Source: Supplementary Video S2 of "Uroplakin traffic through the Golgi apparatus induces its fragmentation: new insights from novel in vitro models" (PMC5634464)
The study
The authors express EGFP-tagged uroplakins, membrane proteins of bladder urothelial cells, in urothelial, MDCK and HeLa cells and follow their route through the cell. MDCK cells do not make uroplakins themselves.

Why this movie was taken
It is the microtubule-disruption condition in a set that also has untreated and cytochalasin D-treated cells. Live MDCK cells express UPIb/UPIIIa-EGFP (green). They were kept overnight in brefeldin A, washed, and held at 20 °C for 2 h to collect the protein in the Golgi. During that hold, 66 µM nocodazole was given for 15 min to depolymerise microtubules. Cells were then moved to 37 °C and filmed by confocal microscopy, one frame every 3.8 s for about 2 min. Single panel; no clock or scale bar is visible in the two frames seen. Only green is described as a marker; the horizontal lines and red, blue and other colour patches are not explained and may be file artefacts.

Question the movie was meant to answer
How do the UPIb/UPIIIa-EGFP-positive structures behave over time when microtubules are depolymerised?

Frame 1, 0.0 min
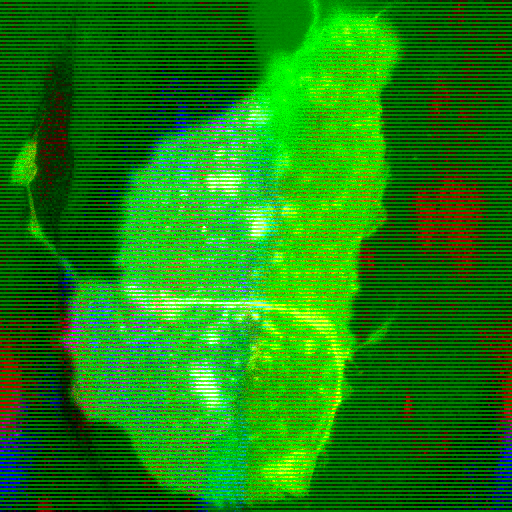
These MDCK cells do not make uroplakins themselves, so the EGFP signal follows an introduced pair, UPIb and UPIIIa. In other work these partners assemble in the ER, and pairing lets UPIIIa leave it. From the Golgi, membrane carriers normally take such cargo outward, with kinesin and dynein moving many of them along microtubules in fast, directed runs. Brefeldin A held the protein back, and after washout the 20 °C hold should have gathered it in the Golgi; warming to 37 °C reopens exit. With nocodazole removing the tracks, the film asks whether the carriers still travel, only jiggle in place, or use another system such as actin.

At the start of filming, two adjoining cells express the protein strongly. The lower cell holds one large, intense patch and a smaller bright spot, while the upper cell holds several separate patches; these are probably Golgi loaded with cargo, and their scatter contrasts with the single compact cluster in the companion untreated cell. Microtubule loss is known to disperse the Golgi, though incomplete reassembly after brefeldin A could look the same. Smaller puncta could be carriers, endosomes or Golgi fragments. A diffuse haze through the cell bodies probably includes protein still in the ER. The bright line where the cells meet suggests some uroplakin already lies at the contacting membranes, perhaps delivered before the block, though overlapping cell edges could contribute. Microtubules are unlabelled, so their loss is inferred from the treatment, and motion cannot yet be judged.

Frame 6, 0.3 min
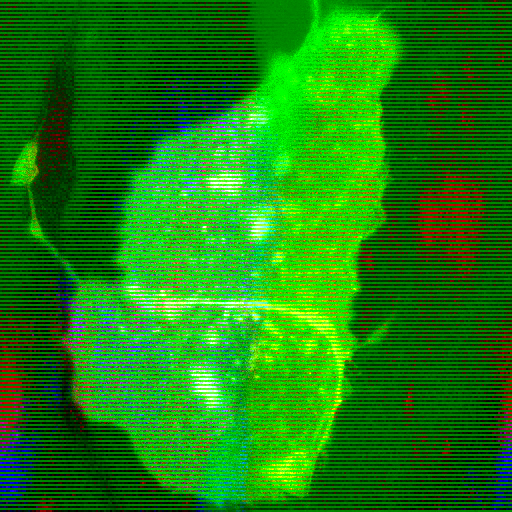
The uroplakin-bearing structures mostly stay where they were over these 19 seconds, as expected if the carriers have lost their tracks. In both cells the large, probably Golgi, patches keep their place and outline, and the cluster of puncta just beneath the cell contact holds nearly the same arrangement. Some small puncta in the upper cell change in brightness or shift slightly, but none can be followed on a long, directed run. In other cells, kinesin or dynein moves carriers at roughly 1 µm per second, enough to cross much of a cell in this time. The remaining small shifts are probably diffusion or tethered jiggling; short actin-based steps are not excluded. The file gives a new image only about every 7.6 s, so a carrier at that speed would jump several micrometres between views, and faint, fast ones could be missed.

The steady patches do not show that Golgi exit is blocked, because emptying normally takes many minutes. The contact line also shows no clear gain of uroplakin.

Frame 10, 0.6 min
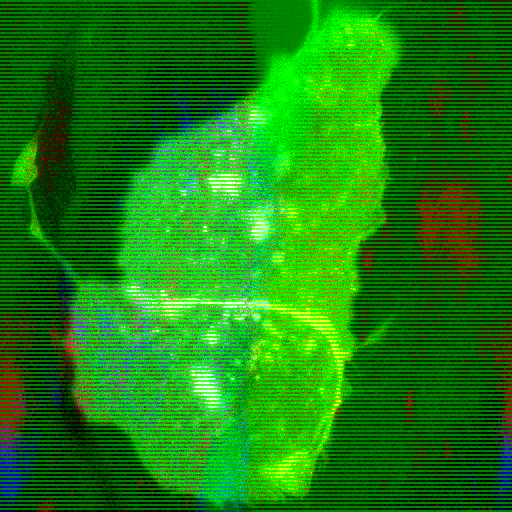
The uroplakin-bearing structures remain confined, so about 38 seconds have now passed without a clear long-range run. In the lower cell, the large, probably Golgi, patch and the single bright spot between it and the contact hold their positions. The small puncta crowded beneath the contact shift slightly against one another, but the group neither disperses nor streams toward the membrane. Such local shuffling fits carriers or endosomes jostling in crowded cytoplasm, perhaps held by the cortical actin meshwork, and short myosin-driven steps could look similar. The companion film of untreated cells gives the contrast: over a 30-second gap about 1 to 2% of the clear puncta here are lost from their sites, against roughly 14 to 19% there. That supports an effect of nocodazole, although only one or two cells were filmed in each condition.

Both cells also keep their outlines and their shared contact. In other cells, microtubule loss can release GEF-H1, activate RhoA and raise actomyosin contractility (PMC7399486), but no obvious contraction appears here. The immobility therefore looks like a transport effect rather than cell collapse, though it does not establish that the cells are unharmed.

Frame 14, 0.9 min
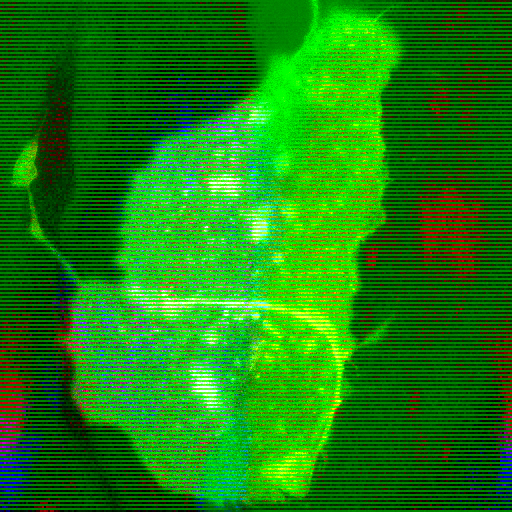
The uroplakin-bearing structures stay confined for another 19 seconds. The large patches in both cells keep their size and very nearly their place, and the isolated puncta in the upper cell keep nearly the same spacing. Small puncta in both cells, including those beneath the contact, shift by no more than a percent or two of the cell's width and make no net progress toward the contact.

In other cells, microtubules regrow fast once nocodazole is washed out; in muscle cells a network was visible after three minutes (PMC3246457). The lack of directed runs gives no sign of such recovery, although it is not stated whether the drug remained in the medium.

The separate patches in the upper cell do not spread further apart in this time. Golgi dispersal after microtubule loss usually takes much longer than these seconds and should slow in the cold, so any Golgi fragments may have formed earlier, or may reflect incomplete reassembly after brefeldin A. The thin processes outside the cells persist too, probably supported by actin.

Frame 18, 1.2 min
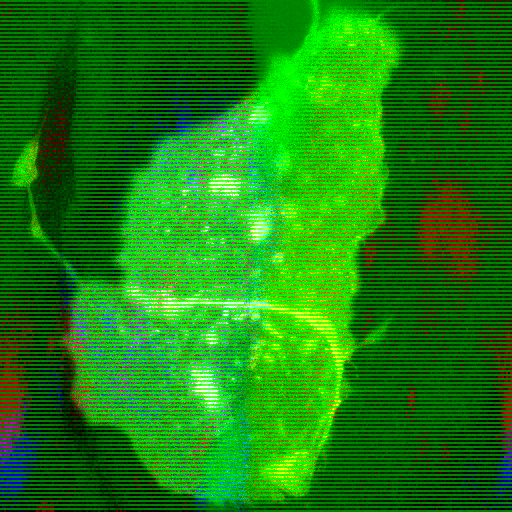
The uroplakin-bearing structures remain in place, now for more than a minute at 37 °C. The large, probably Golgi, patches persist in both cells. In the upper cell one of them has changed outline along one shoulder and settled about one percent of the cell's width toward the contact, and the faint puncta beside it rearrange locally. This looks like slow sagging or reshaping of membrane, since no clear tubule is drawn far out and no fragment travels away. In other cells, kinesin pulling along microtubules helps stretch Golgi membrane into tubules that break off as carriers. Losing the tracks could therefore hinder carrier formation as well as travel, though small vesicles could still bud unseen here.

The puncta beneath the contact again shift only slightly among themselves, and the isolated spot deeper in the lower cell stays put. Freely diffusing small vesicles should gradually wander apart, so this lasting arrangement suggests that many are large, crowded or tethered, perhaps to actin or neighbouring membranes. The contact shows no clear gain of uroplakin. That does not rule out secretion: in other cells, bulk cargo often still reaches the surface without microtubules, by short local movements and more slowly.

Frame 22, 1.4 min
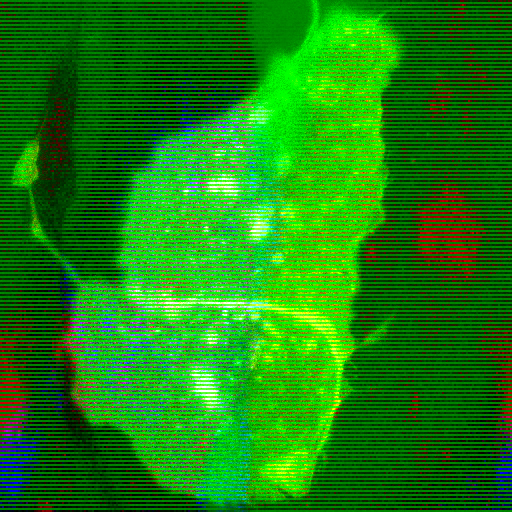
The uroplakin-bearing structures show no new behaviour: at about 80 seconds none has made a clear long-range run. The large, probably Golgi, patches, the isolated spot and the cluster beneath the contact all hold their places. Small puncta beside the lower cell's patch flicker or shift slightly without a consistent direction.

The stillness is shared by structures deep in the cytoplasm and by those near the contact. Tethering to cortical actin could hold the latter but would not easily explain the deep ones, so loss of a cell-wide transport system remains the simpler reading. It also does not depend on what the puncta are, since in other cells both secretory carriers and endosomes use microtubules for long runs. The companion cytochalasin D film supports this: with actin disrupted, roughly a quarter of clear puncta leave their sites within a minute, against a few percent here. Nor is stillness an inevitable result of nocodazole, because c-Src vesicles in other cells keep moving on actin comet tails after microtubule loss (PMC4750819); these uroplakin structures show no such switch. Slow recovery of budding after the 20 °C hold could still contribute.

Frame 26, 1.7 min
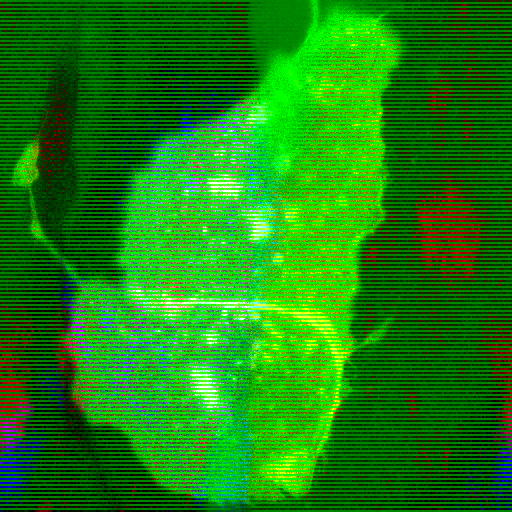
The uroplakin-bearing structures stay confined through about 95 seconds at 37 °C, with no clear long-range run in either cell. The large, probably Golgi, patches, the isolated spot in the lower cell and the lone puncta of the upper cell keep their places, while the puncta beneath the contact only shuffle slightly.

The upper cell, in its arm away from the contact, holds one clear ring about a fourteenth of the cell's width, with a bright wall, a darker centre and smaller spots clustered against it. A membrane protein would look like this if it sat in the wall of a swollen endosome or vacuole; in urothelial cells, internalised uroplakins line multivesicular bodies (PMC4051706), though no marker identifies this compartment. The ring stays put, and its wall is somewhat sharper than a minute earlier, perhaps because it has rounded or shifted slightly in depth. Some members of the cluster beneath the contact form small arcs that may also be vesicle walls, but touching puncta could mimic them. Such large compartments would diffuse slowly through crowded cytoplasm and, without microtubule motors, would have little means of leaving except short actin-based steps or slow drift. Neither the patches nor the contact shows a clear change in uroplakin signal, so net delivery to the membrane remains unresolved on this timescale.

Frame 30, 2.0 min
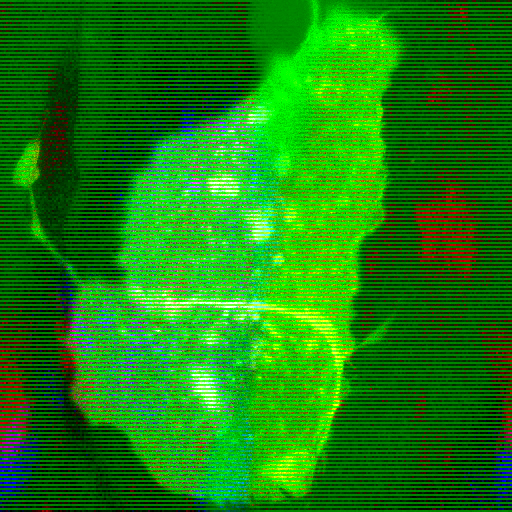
The uroplakin-bearing structures end the film as they began, confined: over nearly two minutes at 37 °C, none has made a clear long-range run. The large, probably Golgi, patches have shifted by only about one percent of a cell's width, and the cluster beneath the contact still only rearranges locally. A lone punctum in the upper cell and, more weakly, the isolated spot in the lower cell look dimmer, while small puncta near the upper cell's margin look clearer. The dimming appears only in the last distinct view and the cells as a whole stay sharp, so it is more likely small local movement in depth than fusion or transport. The lower cell's flank, where the contact curves round, has edged inward by less than one percent of its width. That could be mild contraction or ordinary edge movement, but it is far from collapse.

The system is therefore probably one in which uroplakin compartments persist but lack a means of crossing the cell, leaving diffusion, tethering and perhaps short actin-based steps. In the companion films, puncta leave their sites far more often in untreated and in actin-disrupted cells, which favours dependence on microtubules for this movement. The contact gains no clear uroplakin signal, but two minutes is too short to decide whether secretion itself is blocked.

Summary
MDCK cells normally move membrane cargo over long distances by kinesin and dynein running on microtubules. Here, UPIb/UPIIIa-EGFP should have collected in the Golgi at 20 °C, and nocodazole should have removed the tracks before warming reopened Golgi exit. At 0.0 min, the lower cell holds one large, intense patch and the upper cell several, probably Golgi, along with smaller puncta that may be carriers, endosomes or Golgi fragments, and signal along their contact. From 0.3 to 1.7 min the patches persist and send out no clear long tubule or departing piece, although by 1.2 min one in the upper cell has changed outline and settled by about one percent of the cell's width. Puncta beneath the contact shuffle against one another but neither disperse nor stream toward the membrane. In the last view, a lone punctum in the upper cell and, more weakly, an isolated spot in the lower cell look dimmer, probably because of local movement in depth. The cells' outlines change by less than about one percent of their width, so collapse does not explain the stillness. Diffusion, tethering and perhaps short actin-based steps probably account for the remaining motion.

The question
With microtubules depolymerised, the uroplakin-bearing structures remain largely in place and make only small, local movements, usually a percent or two of the cell's width; I saw no clear long-range run. The frames at 0.0, 0.6, 1.2, 1.4 and 2.0 min show this best, through the persistent patches and the cluster beneath the contact. Within about a minute only 2 to 4% of clear puncta are lost from their sites here, against roughly 20 to 30% in the companion untreated and cytochalasin D-treated cells. That contrast favours microtubules over actin as the system that moves them. It rests on very few cells, however; the puncta counted in the untreated film lie mostly around the Golgi, and microtubules are unlabelled. The file gives a new image only about every 7.6 s, so faint, fast carriers could still be missed. Nor does two minutes without clear gain at the contact show that secretion is blocked.

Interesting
1. The cells have uroplakin signal at their contact from the first frame, with no clear later change. Some protein may have reached the membrane before brefeldin A or during the hold, although overlapping edges could contribute. Confidence is moderate. Surface labelling of the UPIIIa extracellular domain, with a junction marker and z-stacks, would test this.

2. The upper cell holds several separate large patches, whereas the companion untreated cell has a single compact cluster. If the patches are Golgi, it may have reassembled incompletely after brefeldin A or begun to disperse in nocodazole. Confidence is low to moderate. GM130 and TGN46 staining before and after each treatment would distinguish these.

3. The upper cell holds a clear ring, about a fourteenth of the cell's width, with small spots clustered against it. It is present from the start and best seen from about 1.2 min on. It could be a swollen endosome or vacuole carrying uroplakin in its wall, too bulky to diffuse far. Confidence is high that it is a ring and low about its identity; the smaller arcs beneath the contact are less certain. Rab5, Rab7 and Rab11 labelling and electron microscopy would test this.

